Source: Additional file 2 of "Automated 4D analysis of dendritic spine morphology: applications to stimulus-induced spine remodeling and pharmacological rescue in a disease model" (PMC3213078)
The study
The authors set up an automated 3D method to detect, measure and track dendritic spines in cultured hippocampal neurons, fixed or live, and apply it to neurons given the neurotrophin BDNF. Protrusions are classed from length and head and neck width as stubby, mushroom or thin.

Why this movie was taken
It is a sample from the live BDNF experiments. A rat hippocampal neuron, 12 days in vitro, expresses Lifeact-ruby, a red fluorescent actin-binding peptide, shown here in grey (brighter means more label). BDNF (100 ng/ml) was added immediately before imaging. Confocal z-series (0.15 µm steps, 60X objective, 37°C) were taken every 5 min for 1 h; the file has 12 frames. Single panel, a small field with a stretch of dendrite. The caption places a stubby spine at the centre and thin protrusions nearby. No clock or scale bar is visible; the projection type is not stated for the movie, and a tiny bright dot near the centre is not explained.

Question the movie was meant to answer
How do the stubby spine and the neighbouring protrusions behave over the hour after BDNF is added?

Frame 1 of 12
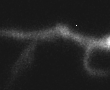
This is a stretch of dendrite from a young hippocampal neuron, at an age when such cells in culture are still building synapses and carry many filopodia and immature spines. Spines and filopodia are shaped by actin, and constant turnover lets either be remodelled within minutes. In other work, dendritic filopodia contain branched filaments and filaments of mixed polarity with myosin II, rather than the tight parallel bundles of conventional filopodia (PMC9998662), so thin protrusions and spine heads probably share much of their machinery. Lifeact-ruby mainly reports filamentous actin, though a thicker process also looks brighter because more label is stacked in it. In other work, BDNF activates TrkB receptors, whose signals reach Rac, Cdc42 and cofilin; the experiment asks whether that reshapes these protrusions within an hour.

BDNF has only just been added, so this frame is close to a baseline. The shaft carries moderate, uneven actin. At its central bend, a low, broad, brighter bulge with no visible neck fits the stubby spine. Two protrusions leave the opposite side: a long, faint, nearly straight one that looks broad and diffuse, and a better-labelled, slimmer one that curls back alongside the shaft and fades as it reaches the field's edge, so neither tip is clearly seen. The long one's diffuse label probably reflects few filaments or partial defocus. The strongest actin signal lies at the field's edge, perhaps a spine head or a thicker dendritic region, but it is cut off. One frame cannot show which parts are stable.

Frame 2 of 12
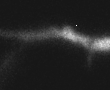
The curled thin protrusion has probably collapsed back toward the dendrite within about five minutes: its hooked outer part is gone, leaving a short, faint, straight stub near the same base. Filopodia at this age are known to extend and retract within minutes; retraction wins when disassembly and myosin-driven rearward flow of the actin network outpace assembly at the tip. Movement of the distal part out of the sampled depth could look similar. The long process on the same side has also faded, so some loss may be focal, and its base now lies farther along the shaft while the spine has moved the other way, which widens the gap between them by about half. Drift alone cannot do that.

Meanwhile F-actin label strengthens in the stubby bulge and in the shaft leading from it to the thick region at the field's edge, while the far shaft beyond the long process loses roughly a third to a half of its label. The bulge is still broad and neckless, but it and its brightest part have shifted toward the retracting protrusion. Local actin assembly could explain the gain, as could a tilt or focus change. Without an untreated control, neither change can be credited to BDNF.

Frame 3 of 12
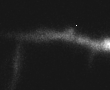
The stubby spine now holds less F-actin label but stands out more clearly, as a small, blunt, neckless bump on the outer side of the bend. Its actin has probably been redistributed: filaments remain at the protruding edge while the broad pool beneath it has dispersed. The brightening in the previous frame was therefore transient, or partly focal, rather than the start of steady enlargement.

The long thin protrusion is again well labelled, and leaves the shaft at a steeper angle. Its return makes its earlier fading more likely to have been movement through depth than disassembly; flexible filopodia commonly swing about their base. The formerly curled protrusion has not recovered and its stub is fainter still, which favours retraction, though defocus remains possible.

Label at the field's edge is now concentrated in a compact, intense patch, possibly an actin-rich spine head. The bump, stub and patch all shift the same way, so some of this is dendrite or stage drift.

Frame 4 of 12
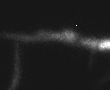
The stubby spine has rounded up again: the blunt tip seen five minutes ago has sunk into a broad, neckless mound, and F-actin label is now concentrated in the mound and the shaft beneath it. The spine has gone from broad to pointed and back over three time points, which suggests an actin network turning over and changing shape without net growth, though tilt or focus could contribute. The shaft just beside it toward the field's edge has dimmed, so the mound stands apart; actin may have redistributed locally, or that segment may have dipped in depth.

The intense patch at the edge now reaches further along the dendrite. A small drift brings more of it into view, and its elongated form makes a swollen, actin-rich shaft as plausible as the spine head suggested earlier.

The long thin protrusion persists, with stronger label along its outer part. The stub remains very faint, with no clear regrowth. Beyond its tip, and separate from it, a faint oblique process has entered the corner of the field. It could be the outer part of the process that once curled there, now lying elsewhere, or a neighbouring protrusion; if the former, the earlier loss was not simple retraction.

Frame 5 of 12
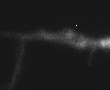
F-actin label is now spread between two sites at the bend instead of pooled in one mound. The stubby spine is a smaller, dimmer, still neckless bump, while the pale stretch of shaft beside it has filled in, with a new patch on the side facing the stub. Filaments were probably lost at the spine and assembled nearby, though a segment returning from a dip in depth would look similar. The edge patch and long protrusion both dim, so focus or bleaching may contribute, but neither alone explains the local gain. The spine still shows no net enlargement.

The long protrusion's base now lies nearer the spine while its outer part has barely moved, so it is not simply swinging about its base, as suggested earlier. The base may slide along the shaft, or the shaft may flex while the outer part stays attached to the substrate.

The stub is slightly clearer but no longer, so it persists without clear regrowth.

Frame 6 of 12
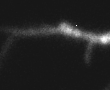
The stubby spine and the shaft beneath it are again rich in F-actin label, and the spine now forms a broad, blunt shoulder at a sharper bend, still without a neck. Renewed filament assembly is likely, but the nearby stub and edge patch brighten too, so this whole segment may have come back into better focus. The recovery argues against bleaching as the main cause of the previous dimming, and the spine's gain resembles its earlier transient ones.

The whole dendrite has shifted toward the spine's side by about half its own width. The stub is clearly better labelled and slightly longer, so the thin protrusion is persisting and may be regrowing. Its base has moved with the shaft while its tip has moved less, so an anchored tip being stretched could also lengthen it. Some of its earlier faintness was probably focal. The separate process in the corner beyond the stub, out of view five minutes ago, is visible again and brighter.

The long protrusion's base is now farther from the spine, reversing its earlier approach. That fits a flexing dendrite better than steady sliding of the base. Its outer part leaves the field, so its length cannot be judged.

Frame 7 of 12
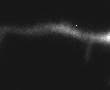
The stubby spine has flattened almost completely into the shaft. The sharp shoulder of five minutes ago is now a smooth, gentle arch, and F-actin label has dimmed there and in the shaft toward the stub, while the shaft on the far side roughly holds its level. The filament network that held the bulge out has probably been partly dismantled, but no matching gain nearby shows where its actin went. The edge patch stays intense, which argues against general bleaching, but the spine could also have tilted into the optical axis. The gain in the last frame was again transient.

The thin stub keeps its base and roughly its length but is fainter, so regrowth has not continued; it may hold fewer filaments or lie partly out of focus. The separate process in the corner beyond it has also changed position.

The long protrusion has almost left the view: only its base remains, at the field's edge. That base has moved further from the spine while the stub's base has stayed put, so drift cannot explain it. Straightening of the bend seems too slight to account for all of it, so sliding of the base, which I downplayed earlier, is plausible again, as is local stretching of the shaft.

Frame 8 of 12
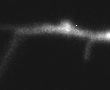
The stubby spine stands out from the shaft again, as a rounded, neckless bump with F-actin label concentrated in it and just beneath it. Its return at the same site suggests that the spine persisted through the apparent flattening. Branched actin could have rebuilt the bulge within five minutes, but a spine tilting back into view would look the same, so my earlier suggestion of dismantling is less secure. The shaft on the spine's far side gains label at least as strongly, roughly doubling, and the stub and long protrusion also sharpen, so better focus of this stretch probably contributes; the edge patch barely changes.

The stub is better labelled and blunt-tipped and about as long as ten minutes ago, so it persists without clear regrowth; its faintness was probably largely focal.

The long protrusion has come back into view, and its base has moved back toward the spine while the stub's base stays put. Near-disappearance at the field's edge was therefore not retraction. This second reversal fits back-and-forth flexing or local stretching of the dendrite better than steady sliding. The shaft beyond this base is thin and faint, as in most earlier frames, so label steps down at the branch point; that segment may hold less actin or dip in depth.

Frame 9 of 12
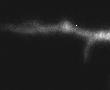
The stubby spine keeps its place and neckless outline but narrows toward its tip and holds less F-actin label, so the last gain has faded like the earlier ones. Filament loss could explain this, but the neighbouring shaft dims too, making a focal shift likely. The edge patch remains bright and spreads toward the stub, so uniform bleaching does not fit.

The long thin protrusion is no longer visible. It may have retracted, but its base has repeatedly moved along the shaft and lay at the field's edge ten minutes ago before returning, so it could equally lie beyond the field or out of depth. Between the site it last occupied and the spine, the shaft is now broader, with a faint swelling on the spine's side. This could be local actin assembly, a new protrusion starting or lying along the shaft, or a shaft segment changing depth.

The stub keeps its length and now tapers from a wider base. A faint part of the separate process beyond it shows again at the field's edge.

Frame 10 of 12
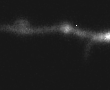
The far dendrite, beyond the stubby spine, now carries a distinct rounded swelling that bulges to the spine's side of the shaft. The broad thickening of five minutes ago has probably moved away from the spine, by a little less than the swelling's own width, and become compact: the shaft it occupied is thin again and has lost label while the new site has gained it, with only a small rise in the total for that stretch. A separate bulge forming as the thickening subsided is also possible. A simple return of the shaft from depth is now less likely than I suggested. The swelling could be a small actin-rich ruffle, a mobile varicosity or a looped protrusion, but one frame cannot establish a new spine.

The stubby spine holds its label in a compact, neckless knot at its base, while the shaft on its far side dims by nearly half, so it stands out more without enlarging. The stub keeps its place and roughly its length but fades strongly, which favours defocus or filament loss over retraction. The edge patch has concentrated toward the field's edge. The long protrusion has not reappeared; since its base could lie beyond the field, retraction remains unproven.

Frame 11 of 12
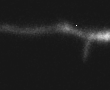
The rounded swelling on the far dendrite has vanished within five minutes, leaving a thin, smooth shaft, so it was not a stable new spine. Its actin may have disassembled in place. It could also have continued away from the spine and out of the field, since the thickening two time points ago lay closer to the spine, and the shaft nearest the far edge has brightened a little; a mobile varicosity or travelling actin-rich ruffle would fit. Movement out of depth is less likely, because the shaft beneath remains visible.

The stubby spine's compact F-actin knot has dispersed into a dimmer, low, neckless shoulder extending along the far shaft, another redistribution without net growth.

The thin stub is clearly labelled again along a straight length, so its last fading was probably focal or a brief loss of filaments. Its base and tip have both shifted slightly toward the spine, with little clear lengthening. The edge patch is less intense at its peak but spreads toward the stub's base, suggesting redistribution or refocusing. The long protrusion remains absent for a third time point. The shaft no longer shows the drop in label that marked its base, so the base may lie beyond the field, and retraction is no likelier than before.

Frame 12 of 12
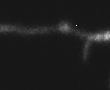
The stubby spine now stands out as a compact, rounded knob, mainly because the shaft on both sides of it has dimmed. The knob itself loses some label, while the shaft toward the stub loses about half and the far flank about a third, so this is not clear gathering of actin into the spine. Filament loss from the shaft would fit, as would these segments dipping in depth; the stub keeps its label, so a uniform loss does not fit. The knob spans the shaft as well as bulging outward and has no visible neck, so a spine tilted toward the optical axis or a small varicosity is also possible. It is not clearly a mushroom spine.

The far dendrite brightens further at the field's edge, by about half. This could be the vanished swelling continuing outward, or the long protrusion's branch point lying just out of view; the protrusion itself is still absent, and its fate is unresolved. The edge patch nearer the stub dims and resolves into two clumps, suggesting local reorganisation of its actin. The thin stub keeps its length and label, so it has outlasted its repeated fadings, and the separate process beyond it is visible again at the margin.

Over the hour, the stubby spine repeatedly changed shape without sustained enlargement, and the thin protrusions changed differently. Without a pre-BDNF or untreated series, this remodelling cannot be attributed to BDNF.

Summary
Actin turnover shapes and reshapes dendritic protrusions. In other work, dendritic filopodia contain branched and mixed-polarity filaments with myosin II (PMC9998662). Lifeact-ruby mainly reports F-actin, although thickness and focus also affect its brightness.

At 0 min, just after BDNF, the dendrite carried a low, neckless stubby spine, a long thin protrusion and a curled one. By 5 min the curled protrusion had lost its hook, probably by retraction, leaving a stub that lasted to 55 min; a separate process came and went beyond it. The spine alternated between mound, blunt bump and broad shoulder, nearly flattened at 30 min and stood out again at 35 min. It narrowed at 40 min and stood out as a compact knob at 55 min, when the shaft on both sides had dimmed.

The long protrusion's base shifted along the shaft, reached the field's edge at 30 min and returned. The protrusion was last seen at 35 min, so it retracted or left view. A swelling on the far dendrite at 40–45 min, apparently moving away from the spine, was gone by 50 min; the shaft at that edge then brightened by 55 min. The actin-rich patch at the opposite edge persisted but reorganised.

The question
The movie answers this partly. The stubby spine stayed at one site and changed shape repeatedly without clear sustained enlargement or a resolved neck (frames 1, 4, 7, 9 and 12). The final knob could be a rounded spine, one tilted toward the optical axis, or a varicosity, so conversion to a mushroom spine is not shown. The curled thin protrusion shortened to a persistent stub that fluctuated in label more than in length (frames 1–2, then to 12), while the long one disappeared from view after frame 8. Focus and field limits leave both fates uncertain, and retraction of the long one is not favoured over its leaving the field. The movie cannot show whether BDNF caused any of this, because there is no pre-BDNF or untreated series.

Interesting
1. The distance from the spine to the long protrusion's base about doubled by frame 7, with reversals on the way, and fell again by frame 8, while the spine-to-stub distance stayed nearly constant. Protrusions may slide, or the shaft may stretch between attachments. I am confident of the movement, not of its cause. A membrane label with shaft landmarks would separate these, and myosin inhibition would test for contractility.

2. The far dendrite thickened, formed a compact swelling farther from the spine and thinned within about ten minutes (frames 9–11). This could be a travelling actin-rich ruffle, a mobile varicosity or a failed protrusion. Label moved from the first site to the second, and the field's edge brightened later (frame 12), which favours travel. I am fairly sure it was transient but unsure of its identity. Imaging every few seconds with a cytosolic volume marker would distinguish them.

3. Once, label fell at the spine as it rose in the shaft beside it (frames 4–5), so the two may share an exchanging actin pool. I have low confidence: at frames 6–8 spine and shaft mostly rose or fell together, and at frame 12 both dimmed. Photoactivatable actin in the spine, ratioed to a volume marker, would test exchange, with untreated and TrkB-blocked controls to test dependence on BDNF.

